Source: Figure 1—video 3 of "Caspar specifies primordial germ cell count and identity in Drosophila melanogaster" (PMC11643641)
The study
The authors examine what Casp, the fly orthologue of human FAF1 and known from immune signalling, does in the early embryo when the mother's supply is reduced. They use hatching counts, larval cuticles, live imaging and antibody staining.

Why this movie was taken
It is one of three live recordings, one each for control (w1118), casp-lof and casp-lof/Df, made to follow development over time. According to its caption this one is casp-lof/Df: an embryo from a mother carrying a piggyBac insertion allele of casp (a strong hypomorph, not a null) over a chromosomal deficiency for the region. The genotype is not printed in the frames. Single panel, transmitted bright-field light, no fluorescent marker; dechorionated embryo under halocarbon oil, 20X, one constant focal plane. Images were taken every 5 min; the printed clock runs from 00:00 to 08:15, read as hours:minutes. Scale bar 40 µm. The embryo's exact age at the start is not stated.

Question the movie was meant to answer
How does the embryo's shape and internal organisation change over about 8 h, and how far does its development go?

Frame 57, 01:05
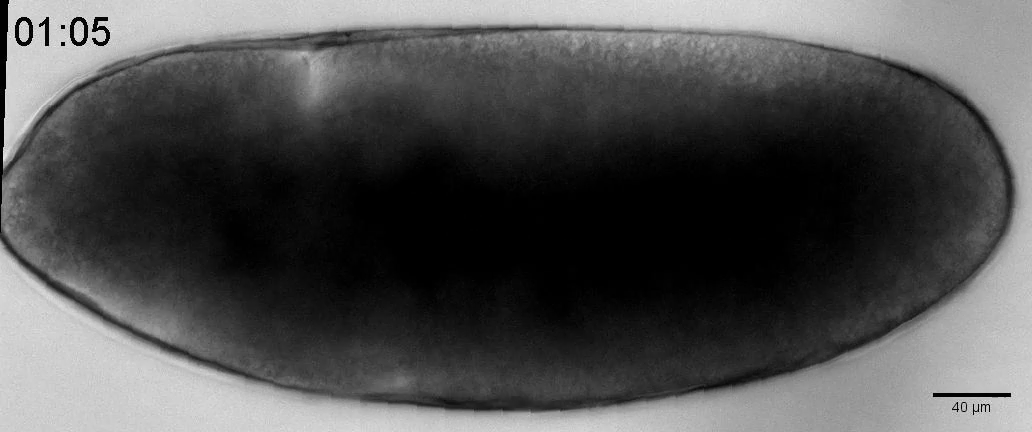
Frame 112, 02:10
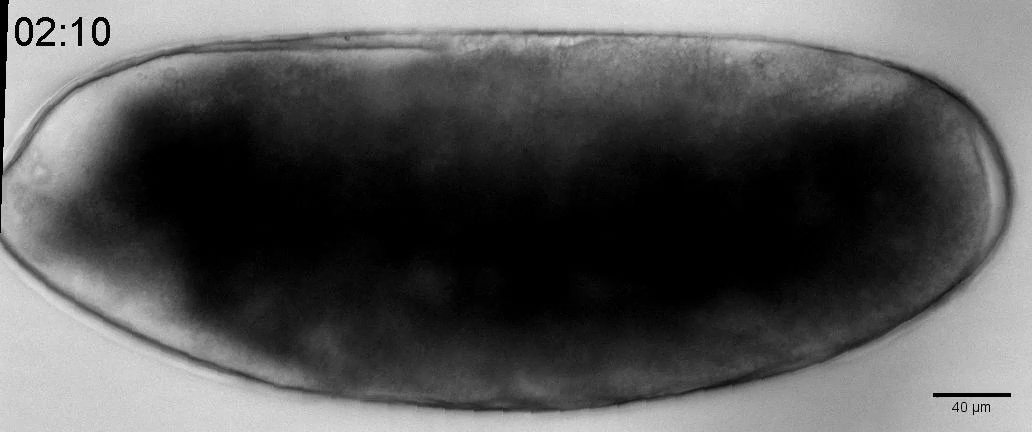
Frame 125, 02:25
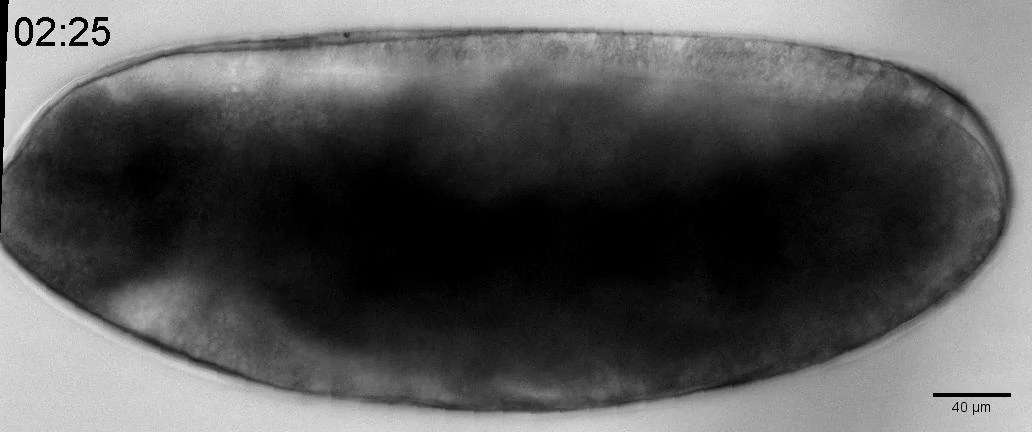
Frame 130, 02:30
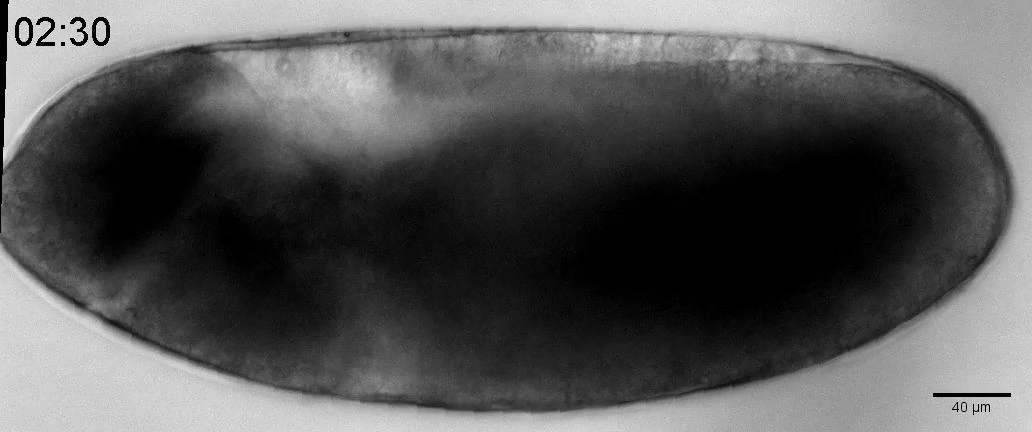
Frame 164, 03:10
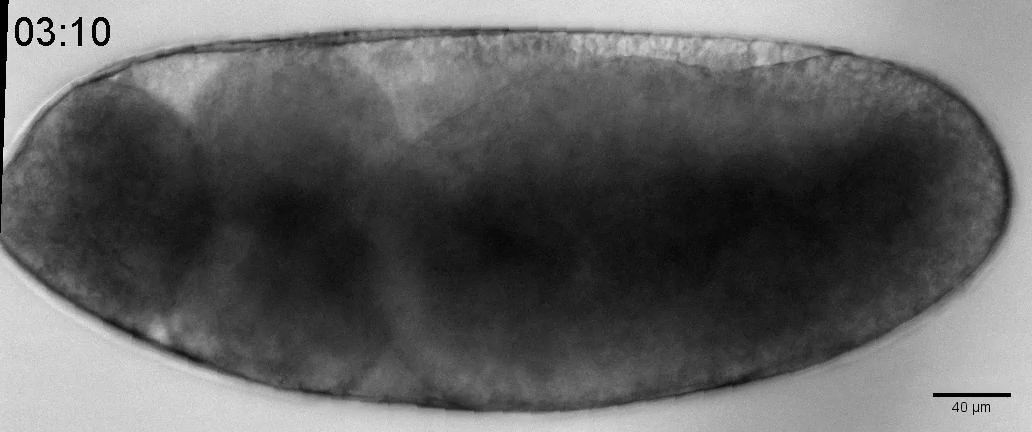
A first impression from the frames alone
The yolk leaves the narrow end and then surges back, a reversible whole-egg flow. Seen: between 01:50 and 02:10 the yolk pulls away from the narrow pole, leaving a clear cap while a crescent gap opens at the blunt pole. By 02:20-02:25 it fills the narrow pole again and clear material lies along the flanks. Known: normal syncytial embryos show milder, reversing cortical contractions and flows linked to the cell cycle. Inference: the contents are still mechanically continuous, and a cortical contraction displaces yolk on a much larger scale than a dividing syncytium needs. The contractile machinery may outlive its coordination with nuclei. The gaps at opposite ends could instead reflect exchange of perivitelline fluid.

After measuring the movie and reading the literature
A failing fly egg heaves at both ends
In one filmed fly embryo short of maternal Caspar protein, the dark yolk draws back from both ends of the egg for about twenty minutes, refills them, and then breaks up for good into separate masses.

First, what is missing. This is one event in one embryo. No marker of myosin, actin or nuclei was filmed, fertilisation and age are unknown, and no control of the same early stage exists. The one flow test that could be run, matching texture between images, failed. The cause is therefore inferred.

The control embryo has a clear layer of cells around its yolk from its first frame. The casp-lof/Df embryo has none. Its surface shows small dents from about 00:30 that become larger after 01:00.

The reported event is real. From 01:55 to 02:15 the yolk draws back from the narrow end, leaving a cap that reaches 99% of outside brightness. Bright area there was at most 2.6% of the egg plane in 23 of 23 earlier images, rises to 8.2%, and is 0.7% at 02:30. A sharp-edged gap up to 15 um wide is open at the blunt end in four images and closed by 02:15. The outer membrane stays put, so drift or rolling is unlikely.

Several measurements limit the first description. A tongue of yolk stays near the narrow tip and on-axis edges hardly move, so the end is not emptied. Clear space shifts to the flanks and stays, so only the ends reverse. Optical density in the plane drops from 02:20, so contents are not simply shuttled within it. Dents cannot be followed reliably from image to image.

The simplest reading is that a contractile surface, lacking an organised cell sheet, squeezes the contents in irregular pulses before final break-up. Disordered actin in fixed embryos of this genotype fits. A late, exaggerated form of normal pole retraction, or degeneration, remains possible, and at the narrow end the cap could be clear cytoplasm rather than fluid.

The casp-lof movie has a related narrow-end gap that grows and closes, then a clear blunt end that does not refill in the same way, and no comparable burst of motion. The full sequence was thus seen in one of two mutant embryos.

The source paper already describes irregular, uncoordinated movements with blebbing; its stills skip this interval. Chaotic cytoplasmic movements in cell-cycle-arrested fly embryos are also in print. What is left is a detailed sequence from one embryo, of a known kind of failure.

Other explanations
1. Late or exaggerated normal pole retraction of cleavage-stage embryos (established knowledge: cytoplasm normally withdraws from both poles and refills). About 15%; overlaps with the main reading. For: both poles, reversible, age unknown, tidy crescent in casp-lof. Against: ragged here, preceded by dents, runs into break-up. Not tested: no cleavage-stage control was filmed.
2. Degeneration of an unfertilised or already failing egg without an active pulse. About 15-20%. For: no nuclei or cells seen before the event; optical density falls from 02:20; about 40% of these eggs do not hatch. Against: dents that recover. Fertilisation not checked.
3. Hyaline bleb at the narrow end: clear cytoplasm, not outside fluid. Not excluded there (blurred inner edge, ring-like bodies in the cap). Less likely at the blunt end, which has a sharp edge. The source authors speak of blebbing. Compatible with contraction.
4. Passive exchange of perivitelline fluid. Fits the order of opening and closing of gaps but needs a driver.
5. Rolling, focus or display artefact. Under 5%.

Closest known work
Nearest opened: PMC7608951 (passages). Fly embryos arrested at cycle 12 by cyclin knockdown show 'anomalous chaotic cytoplasmic movements' and disrupted cortical nuclei about when cellularisation was due. Same: disordered movement in an uncellularised, arrested embryo. Differs: cause and imaging; no polar gaps or yolk withdrawal in the passage. What is left as new is only the described sequence in one casp embryo: dents, gaps at both poles, refilling, break-up.
PMC10645513 (passages): normal cycle 4-6 cortical contractions drive bulk flow, about 0.3 um/s at the cycle 6 peak. Normal and ordered.
PMC3813724 (passages): mitotic wavefronts as mechanical waves in the normal syncytium; no gaps in the passages read.
PMC6264906 (abstract only): starfish oocyte flows set by surface contraction.
PMC11643641 (source, passages): irregular movements and blebbing.

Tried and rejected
Block matching gave no trustworthy flow field. Rim-brightness peaks: at 01:40-01:50 one lies at x 816, 864, 880 px, but others occur at the same times (672 and 928 at 01:40; 224 and 232 later) and the track before 01:40 is ambiguous, so no travelling wave, speed or period is claimed. Long-axis kymograph and on-axis thresholds mostly miss the event. The bright-area measure also scores the control's clear cell layer, so it was used within this embryo with visual checks. Optical-density total was not conserved. Ten searches of titles and abstracts found no report of this sequence.

